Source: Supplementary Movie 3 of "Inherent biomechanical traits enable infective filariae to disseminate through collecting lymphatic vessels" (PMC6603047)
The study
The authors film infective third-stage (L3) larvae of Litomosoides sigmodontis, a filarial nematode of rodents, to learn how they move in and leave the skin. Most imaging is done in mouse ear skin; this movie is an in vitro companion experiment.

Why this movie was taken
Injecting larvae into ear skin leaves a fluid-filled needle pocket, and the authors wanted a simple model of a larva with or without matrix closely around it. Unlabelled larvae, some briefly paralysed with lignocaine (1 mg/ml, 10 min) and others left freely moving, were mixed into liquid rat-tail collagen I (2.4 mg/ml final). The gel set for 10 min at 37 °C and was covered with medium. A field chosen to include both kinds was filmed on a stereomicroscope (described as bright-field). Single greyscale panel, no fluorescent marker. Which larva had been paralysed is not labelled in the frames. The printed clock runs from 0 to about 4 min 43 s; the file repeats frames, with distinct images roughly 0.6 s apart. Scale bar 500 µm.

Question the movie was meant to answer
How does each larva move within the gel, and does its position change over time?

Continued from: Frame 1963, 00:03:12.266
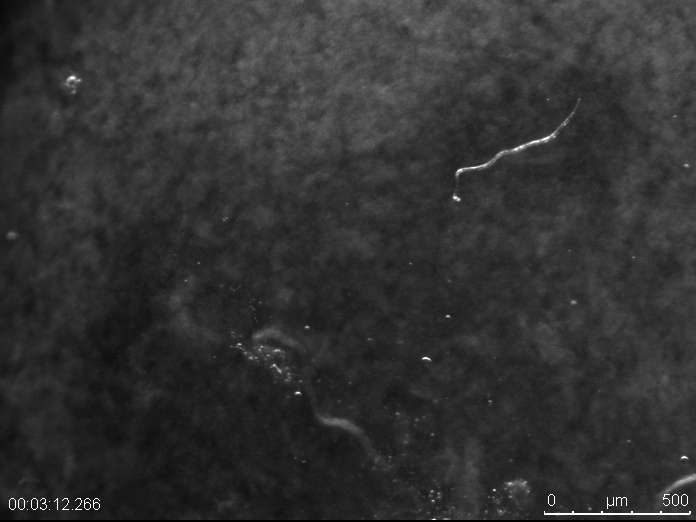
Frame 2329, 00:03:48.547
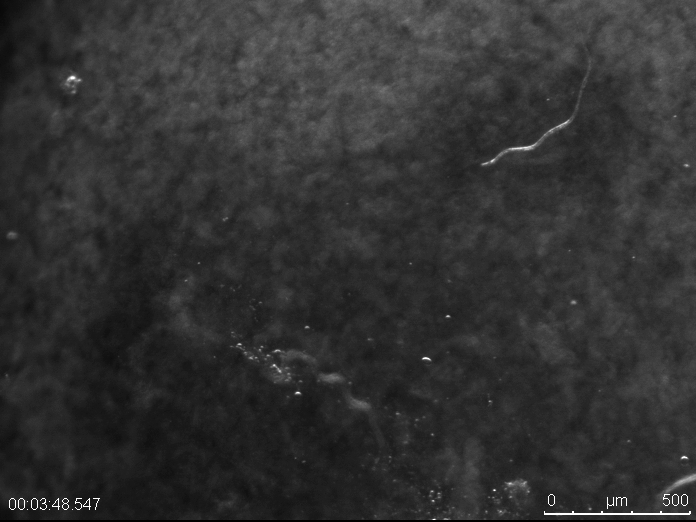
The upper larva has left its coil and is travelling as a whole, driven by bending waves. Small bends run from its leading end back toward the rear, about one every 4–5 s, spaced roughly 200 µm apart and moving at some 40–60 µm/s. In other nematodes forward crawling uses waves that pass from head to tail [PMC4277086], so the leading end is probably the head. The last bend behind the kink straightens by about 3:30. The rear end then slides forward roughly 100 µm between 3:36 and 3:48, bringing its total shift to about 150 µm. The slender end gains close to 200 µm, mostly before 3:36, although it fades as it probably moves in depth. Stationary, evenly focused debris rules out image drift. Traceable length stays near 600 µm and the rear largely retraces the body's earlier course. The larva is therefore probably confined to a close-fitting track, but it advances by only a small part of each wave and slips for the rest.

The lower larva keeps remaking its bends every few seconds, and they also tend to run from its free far end toward the granules. One part stays beside the granules and its blurred far end makes no clear gain. Active muscle without travel still fits a loose pocket. The contrast supports the upper larva being the paralysed one, without proving it.

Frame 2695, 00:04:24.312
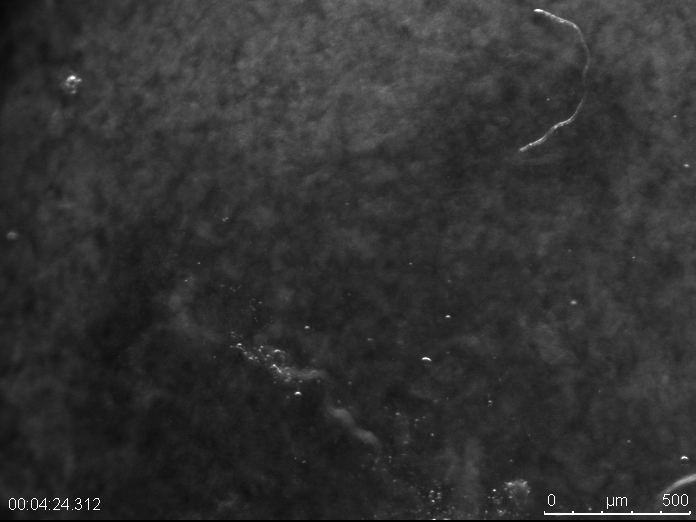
The upper larva is steering along a curved path with its whole body following. After 3:54, when both ends can be traced, each advances about 70–80 µm along the same curve. The broad curve keeps its place relative to the debris, but the small bends on it do not: they run back from the leading end at some 40–55 µm/s, about one every 4–5 s, while the body gains only 2–3 µm/s. A nematode crawling on agar hardly slips, so each wave carries it nearly a wavelength, whereas one in liquid slips greatly [PMC2430527]. This larva therefore probably slips through most of each wave, even though collagen seems to keep it on one track and its bends shallow. The rear moves about 140 µm over the whole interval in steps, mainly before 4:00 and again by 4:18, so progress still comes in bouts. The leading end's larger apparent gain by 3:54 partly reflects hidden body coming into focus; about 690 µm is now traceable.

The lower larva nearly straightens at 4:00, then bends again. Its brightest bend shifts about 120 µm outward, but the faint far end shows no clear gain and the near part stays beside the granules. This is again a change of posture without travel, consistent with a loose pocket.

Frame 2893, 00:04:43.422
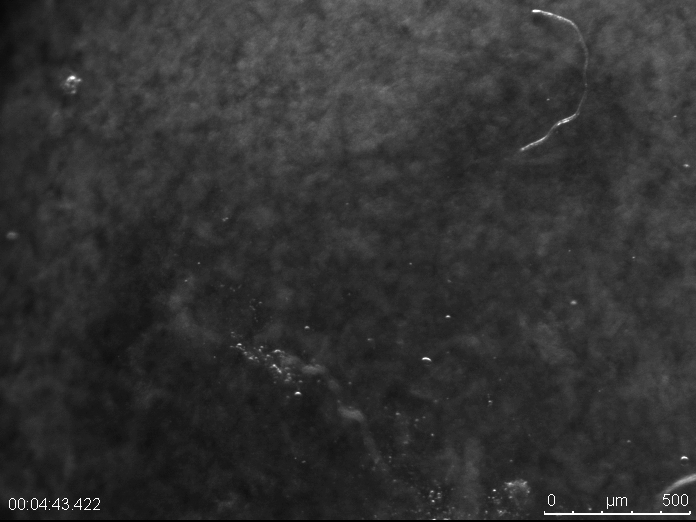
The upper larva is pausing in its collagen track, but its muscle is not. Both ends stay within about 10 µm of where they were, relative to the debris, over 19 s. Meanwhile shallow bends keep running from the leading end to the rear about every 4 s, as they did while it travelled. Thrust has therefore failed without the rhythm stopping; the waves probably slip along the track, perhaps because they are slightly shallower now or because the leading end meets more resistance. None of the earlier gain is lost.

The lower larva stays vigorous without travelling. It throws up a loop beside the granules by 4:27, stretches into a long shallow bend by 4:34, then folds again by 4:43. Its thin far end hooks over and grows easier to trace from 4:34, but a fainter version was already visible, so no clear outward gain is shown.

By the end, therefore, bending alone does not explain the difference: the upper larva has moved hundreds of micrometres, while the lower remains near its clump. The probable cause is how closely collagen surrounds each body. That fits the upper larva having been paralysed, but intrinsic differences between two animals cannot be excluded.

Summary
The L3 larva bends by contracting longitudinal body-wall muscle against pressurised body fluid and an elastic cuticle; bends give thrust only where the surroundings resist. Both main larvae were active within the first 36 s. In that time the upper larva drew its trailing end some 240 µm into a coil as its leading end emerged beyond. The coil kept to one spot until about 3:12 but dwindled as the leading end advanced in bouts, including about 40 µm near 2:01–2:07 and 50–60 µm near 2:48–2:51. The rear then left the coil and slid forward clearly from 3:36. Both ends followed one curved track, while shallow bends ran from the leading end to the rear at roughly 40–60 µm/s, 200 µm apart. The body gained only a few µm/s, so most of each wave slipped, and from 4:24 the waves continued with no advance. The lower larva repeatedly switched between zigzags, S-shapes and near-straight postures, with wider bends that tended to run from its far end toward the granules, but it remained beside them. Its bends probably slipped in a looser, fluid-filled space. A bright arc at the edge of the field never moved and may not be a larva.

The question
The movie answers this partly. It shows clearly that both main larvae bend but only the upper one travels: comparing 0:00 with 4:43, its leading end is roughly 700 µm away and its trailing end about 360 µm away, while the debris is nearly in place. The first 16 s and the 3:36–4:24 stretch best show whole-body sliding. The lower larva changes posture between 0:00, 1:31, 2:30 and 4:43 but stays beside the same granules; blur limits tracing of its ends. The cause is not shown. The pocket is invisible, the treatment is unlabelled and only two larvae can be compared, so the upper larva having been paralysed is an inference.

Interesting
First, the upper larva's coil lost about half its brightness by 2:07 and was nearly gone by 3:12 as the leading end lengthened, and a rear stub moved around it. The coil was probably a winding stretch of track through which the body was drawn. I am fairly confident of the feeding but not of whether the coil also anchors the larva; fast three-dimensional imaging, with beads in the gel to measure traction, would test it.

Second, the upper larva kept the same wave rhythm whether it advanced or paused. In other nematodes forward waves run from head to tail [PMC4277086], so the leading end is probably the head, and progress may depend on grip more than on effort. I am confident of the waves but not of the reason for the pause. Varying collagen density, and imaging collagen by reflectance to see whether the retraced path is an open tunnel, would test it.

Third, the lower larva's far end reached about 120 µm farther from the granules between 1:31 and 2:59, then was drawn back about as far by 3:12. It may creep and reverse, or merely slip passively. I have low confidence because folding and focus varied; tracking bend direction in larvae of known head end, in pockets of measured width, would separate these.

